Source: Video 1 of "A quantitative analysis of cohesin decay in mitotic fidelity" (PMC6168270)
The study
The authors remove defined fractions of cohesin, the ring complex that holds sister chromatids together, from metaphase chromosomes of living Drosophila syncytial embryos. Strains carry different mixes of TEV-cleavable and TEV-resistant Rad21 (a cohesin subunit), and TEV protease is injected.

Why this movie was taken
It compares a control (top; probably all Rad21 TEV-resistant) with two examples of strain D after TEV cleavage (middle, bottom). In strain D about 22% of chromosome-bound cohesin is TEV-resistant. Embryos were first arrested in metaphase with dominant-negative UbcH10, which keeps the spindle intact. Markers should be His-RFP (DNA) and Cid-EGFP (centromeres). Left: merge; right: one channel in grey. The movie's colours are not stated; they look swapped from the paper's figure, with DNA green and centromeres red, and the grey channel is probably centromeres. Widefield, deconvolved, one frame per minute; printed clock 0 to 20 min, presumably from TEV injection. Scale bar length not stated for the movie (5 µm in the related figure).

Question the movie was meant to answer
How do chromosomes and centromeres behave over time after part of the cohesin is cleaved, compared with control?

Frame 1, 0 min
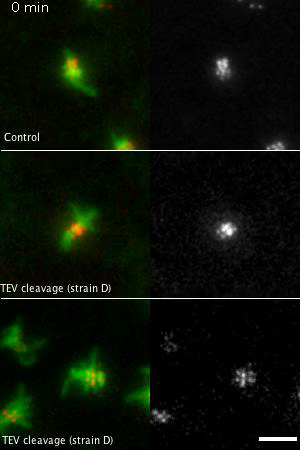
Each nucleus here is a mitotic figure in the shared cytoplasm of a syncytial fly embryo, held in metaphase because dominant-negative UbcH10 blocks the ubiquitination by the APC/C that would destroy securin and cyclin B. Separase therefore should stay off, and the spindle, unlabelled here, keeps pulling on sister kinetochores from opposite poles. Cohesin rings resist that pull, and the balance generates tension that stabilises correct attachments. TEV protease now stands in for separase: in strain D it should cut most Rad21, leaving roughly 22% of the rings, while Cdk1 activity stays high. The test is whether that remnant can still hold sisters together and keep chromosomes aligned under sustained force, or whether cohesion gives way.

At the start, cohesion appears to be holding in all three embryos. The centromeres, probably marked by Cid, sit in one compact cluster in each central figure, as expected for bioriented chromosomes at the spindle equator, while histone-labelled arms trail outward. In the lower strain D nucleus, centromere dots form closely spaced rows, perhaps sister centromeres stretched apart under tension, though individual pairs cannot be assigned. That figure is somewhat looser than the others, but no centromere group has moved off toward a pole, so any cleavage so far has had no clear mechanical effect.

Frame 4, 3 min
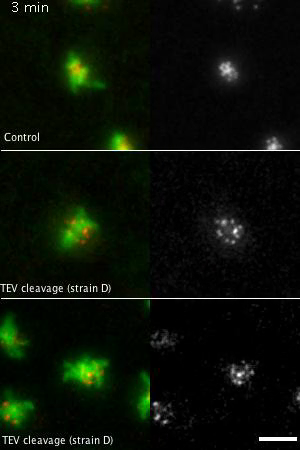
Cohesion now seems to be yielding in strain D, most clearly in the middle embryo. Its centromeres resolve at 1 min from one cluster into two parallel rows lying along the DNA plate. Rows alone are what aligned sister kinetochores under tension should look like; the sign of weakened cohesion is that they keep widening, so that the centromeres spread about 1.7 times as far by 3 min as at the start, probably because cut Rad21 opens the rings that resisted the spindle.

By 3 min the rows break up into separate dots around a hollow centre, so kinetochores are probably no longer pulled evenly. The spread still runs almost at right angles to the plate, as bipolar pulling predicts. In fly embryos whose cohesin is fully cleaved, separated chromatids shuffle between the poles (PMC5451211), but nothing here requires that yet, and a tilting spindle could also make a ring. The histone-labelled DNA remains one mass, so residual cohesin may still link many sisters.

The lower nucleus also loses its rows and draws in its long arms, but its centromeres spread less. Control centromeres stay as tightly clustered as at the start, so intact cohesin withstands the same arrest.

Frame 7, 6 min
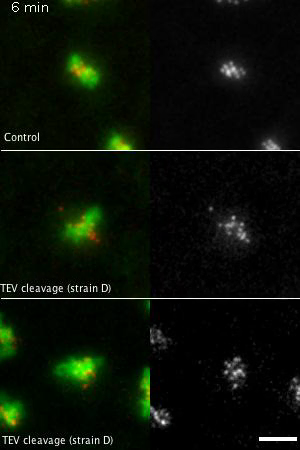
The spindle is now pulling a few centromeres poleward in the middle strain D nucleus while the others stay near the equator, so cohesion is failing unevenly. The ring resolves into two groups at 4 min. At 5 min single centromeres lie beyond opposite sides of the DNA, roughly 1.4 plate lengths apart and in line across the plate; by 6 min one has rejoined the edge, and the other has moved somewhat back but remains clearly detached. This fits opposite pulling along a fixed spindle axis better than free wandering. The detached centromere carries little visible histone signal. It may be the tiny fourth chromosome, which has little arm to hold it, or centromeric chromatin stretched away from its arms.

Most histone-labelled DNA stays in a mass lying across this axis. After complete cohesin cleavage in such embryos, poleward segregation begins within 2 to 5 min of TEV injection (PMC5451211); its absence here suggests that residual rings still hold many sisters, provided cleavage has run its course. The lower nucleus gives way less so far: centromeres spread across its DNA, and one stands just outside at 5 min but is back at the edge by 6 min.

The control draws in its trailing arm and its centromeres form a short band, with none lost, consistent with intact cohesin maintaining alignment.

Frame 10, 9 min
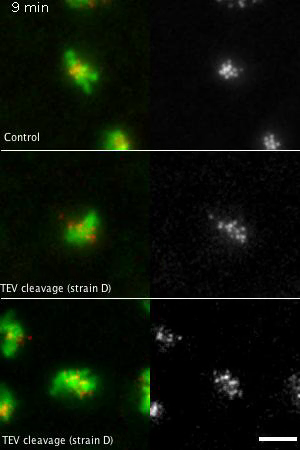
Strain D has reached a partial failure: the spindle pulls out occasional centromeres, but their overall spread has stopped growing in the middle nucleus and most chromosomes stay together. Its outlying centromere swings back at 7 min, closing about two-thirds of its gap to the DNA, then moves out again by 9 min along the same line. The other centromeres string out between it and the opposite edge, while the DNA remains one mass. Such a swing could come from elastic recoil against surviving cohesin followed by renewed pulling, or from a kinetochore losing and regaining its grip on microtubules during error correction.

In the lower embryo, a neighbouring nucleus also pushes a centromere out from 7 min, and it stands clear of the DNA by 9 min, again with little visible histone. A repeat in a second embryo favours a small chromosome or a stretched centromeric region over an isolated accident. The central nucleus has taken back the centromere that projected earlier, so that excursion was reversible.

Control centromeres remain compact as arms splay outward, so the arrest alone has not scattered them.

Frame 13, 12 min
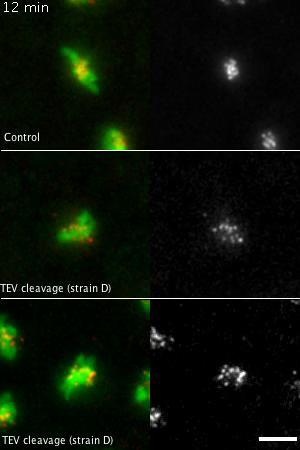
Strain D has settled into an unstable standoff: centromeres keep making excursions toward the poles, but most chromosomes stay together. In the middle nucleus the spindle draws the detached centromere farther from the DNA through 11 min. A second centromere follows it out on the same line at 10 min and is no longer outside by 11 min. By 12 min the first sits slightly closer and is dimmer, perhaps because it is leaving focus. The remaining centromeres still spread across one DNA mass.

In the lower embryo, the escaped centromere of the neighbouring nucleus rejoins others at the DNA edge by 10 min, and by 12 min one stands clear on the same side again. This repeat suggests a stretched centromeric region recoiling or a kinetochore changing its attachment, rather than a chromatid lost for good. The central nucleus now spreads its centromeres as widely as the middle one, opening them into a ring before many gather on one side by 12 min. Its DNA turns by about 50° and the axis of centromere spread turns with it, so the whole spindle has probably rotated; surviving cohesin probably limits the separation.

The control tightens its centromeres into a compact band while its arms straighten into a narrow plate, so intact cohesion still supports alignment.

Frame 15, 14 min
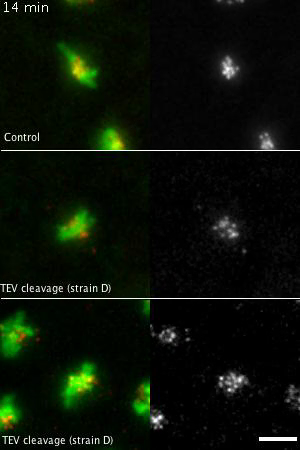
The spindle again holds single centromeres on both sides of the middle strain D nucleus. The long-detached one moves farther out by 13 min and stays well clear, faint, while another leaves the opposite edge and stands clear of the DNA by 14 min. They lie along roughly the same axis, about 1.4 plate lengths apart, so they could be the two sisters of one small chromosome, such as the fourth, whose cohesion failed completely. Their identity can't be traced, so they could also come from different chromosomes, each still cohered but misaligned. The other centromeres draw closer together within a compact DNA mass, suggesting that surviving cohesin still holds most chromosomes against the same pull.

In the lower embryo, the neighbouring nucleus keeps sending centromeres out, and at 14 min one dot stands clear of its DNA with another at the edge. The central nucleus opens its centromeres at 13 min and regathers them by 14 min, again a reversible loosening.

Control centromeres stay clustered although arms splay at one end of the plate, so arm movement alone does not imply lost cohesion.

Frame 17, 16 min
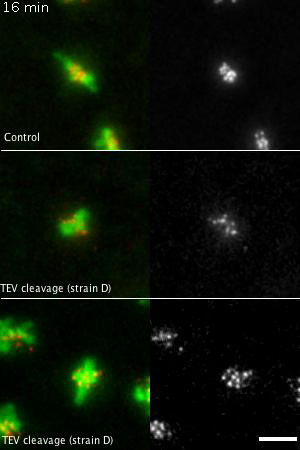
Strain D chromosomes remain stretched rather than segregated, which suggests surviving cohesin is still resisting the spindle at 16 min. In the middle nucleus, the two detached centromeres keep about the same spacing at 15 min, but one has moved closer to the DNA while the other has moved farther away, as if the pair had shifted together toward one pole. By 16 min the first can no longer be told apart from the edge of the centromere group, probably because that inward movement continued, though defocus could contribute; the other is faint but still clear of the DNA. The remaining centromeres string out roughly along the same axis, while the DNA stays a single compact, lobed mass.

In the lower embryo, the neighbouring nucleus draws its outlying centromeres back to the DNA edge by 15 min, then one projects again by 16 min, on a somewhat different side. The central nucleus spreads its centromeres across the DNA at 15 min and partly regathers them. Such repeated reversals fit elastic recoil or changing attachments, which the frames can't separate.

The control keeps its centromeres clustered and draws its splayed arms back into a narrow plate.

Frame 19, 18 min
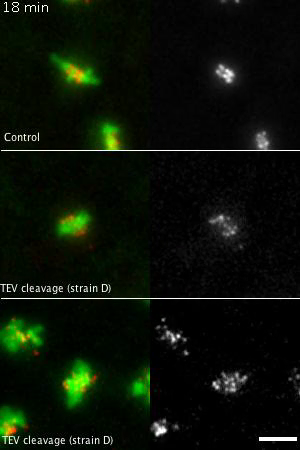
Opposing spindle forces are again spreading strain D centromeres without parting the chromosomes. In the lower embryo, the central nucleus stretches its centromeres obliquely across its DNA by 17 min and holds them there at 18 min, with groups on both flanks, as wide a spread as it has yet shown. This two-sided spread suggests bipolar pulling against sisters still linked by residual cohesin, more than random wandering. The neighbouring nucleus keeps one centromere outside its DNA and by 18 min shows another at the opposite edge. A third nucleus, partly in view, now has a centromere apart from its otherwise tight cluster.

The middle nucleus separates its centromeres into two groups on opposite sides of one compact DNA mass at 17 min and keeps them as far apart at 18 min. Single centromeres sit just outside both edges at 17 min, much closer together than at 15 min, so the earlier outliers have probably been drawn back. By 18 min the one on one side has moved out again, and its counterpart is not resolved.

Control centromeres stay clustered within an elongated plate, so intact cohesin is still withstanding the prolonged arrest.

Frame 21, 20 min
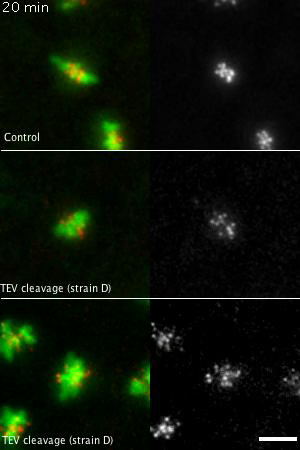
Strain D ends the movie still caught between poleward pulling and residual linkage. In the middle nucleus, the spindle again holds a centromere clear of the DNA on one side at 19 min, with a fainter dot beyond the opposite side, along roughly the earlier axis. By 20 min one very faint dot lies still farther out on the first side and the other is no longer seen, leaving the remaining centromeres in two loose groups over one compact DNA mass. Having moved in and out on the same line since 5 min, centromeres on this side behave as if tethered or repeatedly reattached rather than delivered to a pole, if they are the same ones.

In the lower embryo, the central nucleus keeps centromeres on both flanks, and one group now projects further from the DNA, consistent with sustained bipolar stretching. The upper neighbour's outlier is still outside its DNA at 20 min but much dimmer, perhaps leaving focus, while the lower neighbour's tight cluster loosens.

Control centromeres stay clustered on a narrow plate, so 20 min of arrest alone does not scatter them. The remaining cohesin, about 22% by design, probably prevents wholesale sister separation here but cannot keep every centromere aligned.

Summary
Dominant-negative UbcH10 holds these nuclei in metaphase: the APC/C should be blocked, separase off and Cdk1 high, while the unlabelled spindle pulls sister kinetochores toward opposite poles. Cohesin resists that pull, and the balance keeps chromosomes aligned. TEV protease removes most of that resistance in strain D, probably leaving about 22% of the rings.

All nuclei start with fairly compact centromeres. In the middle strain D embryo, centromeres form two rows by 1 min and spread about 1.7 times as far by 3 min, then spread little further. The spread keeps one axis, nearly at right angles to the DNA plate, through 20 min. Single centromeres lie beyond opposite sides at 5 min and again at 14, 15 and 19 min, moving in and out between times. The lower embryo gives way more slowly: its central nucleus reaches a similar spread by 10 min and holds centromeres on both flanks from 17 to 20 min, and a neighbour repeatedly extends and retrieves centromeres from 7 min. Most DNA nevertheless stays in one mass, so residual cohesin probably still links many sisters. Control centromeres remain clustered throughout, while the arms settle into a narrow plate.

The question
The movie answers this partly. Control chromosomes stay aligned with clustered centromeres for 20 min (compare 0, 12 and 20 min), so arrest alone does not scatter them. Strain D centromeres spread within minutes, and a few leave the DNA (5 and 14 min in the middle; 9, 12 and 16 min in the lower neighbour), but wholesale sister separation is not seen by 20 min. When all cohesin is cleavable, poleward segregation begins within 2 to 5 min of TEV injection in such embryos (PMC5451211). Partial cleavage therefore appears to weaken cohesion and alignment without abolishing linkage.

Sister pairs cannot be traced, cleavage is not measured, and outliers may leave focus. With one control and two strain D embryos, the movie cannot define how much cohesin is enough.

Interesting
1. Escaped centromeres carry little visible histone (6, 9 and 14 min). Small fourth chromosomes may lose cohesion or alignment first, or centromeric chromatin may be stretched from its arms. Moderate confidence in the observation, low in the cause. Chromosome-specific FISH after fixation, or a live fourth-chromosome tag, would separate these.

2. Centromeres leave and approach or rejoin the DNA in both strain D embryos (5–7, 7–11 and 13–17 min in the middle; 9–10, 10–12 and 14–16 min in the lower neighbour). Residual linkage may recoil elastically, or Aurora B may reset attachments. Moderate confidence that some returns are real, because the dots can be followed over successive positions along one line. Fast 3D imaging with labelled microtubules, with and without Aurora B inhibition, would test this.

3. The middle strain D DNA mass shrinks by over a third in visible area and brightens, while the control and lower central nucleus shrink only about a tenth; the control's arms draw in by 6 min but extend again by 12 min. The change may be arm retraction or compaction after cohesin loss, a tilting plate, or DNA leaving focus. Moderate confidence in the change, low in the cause. Chromatin volume measured in 3D, with buffer and full-cleavage controls, would help.

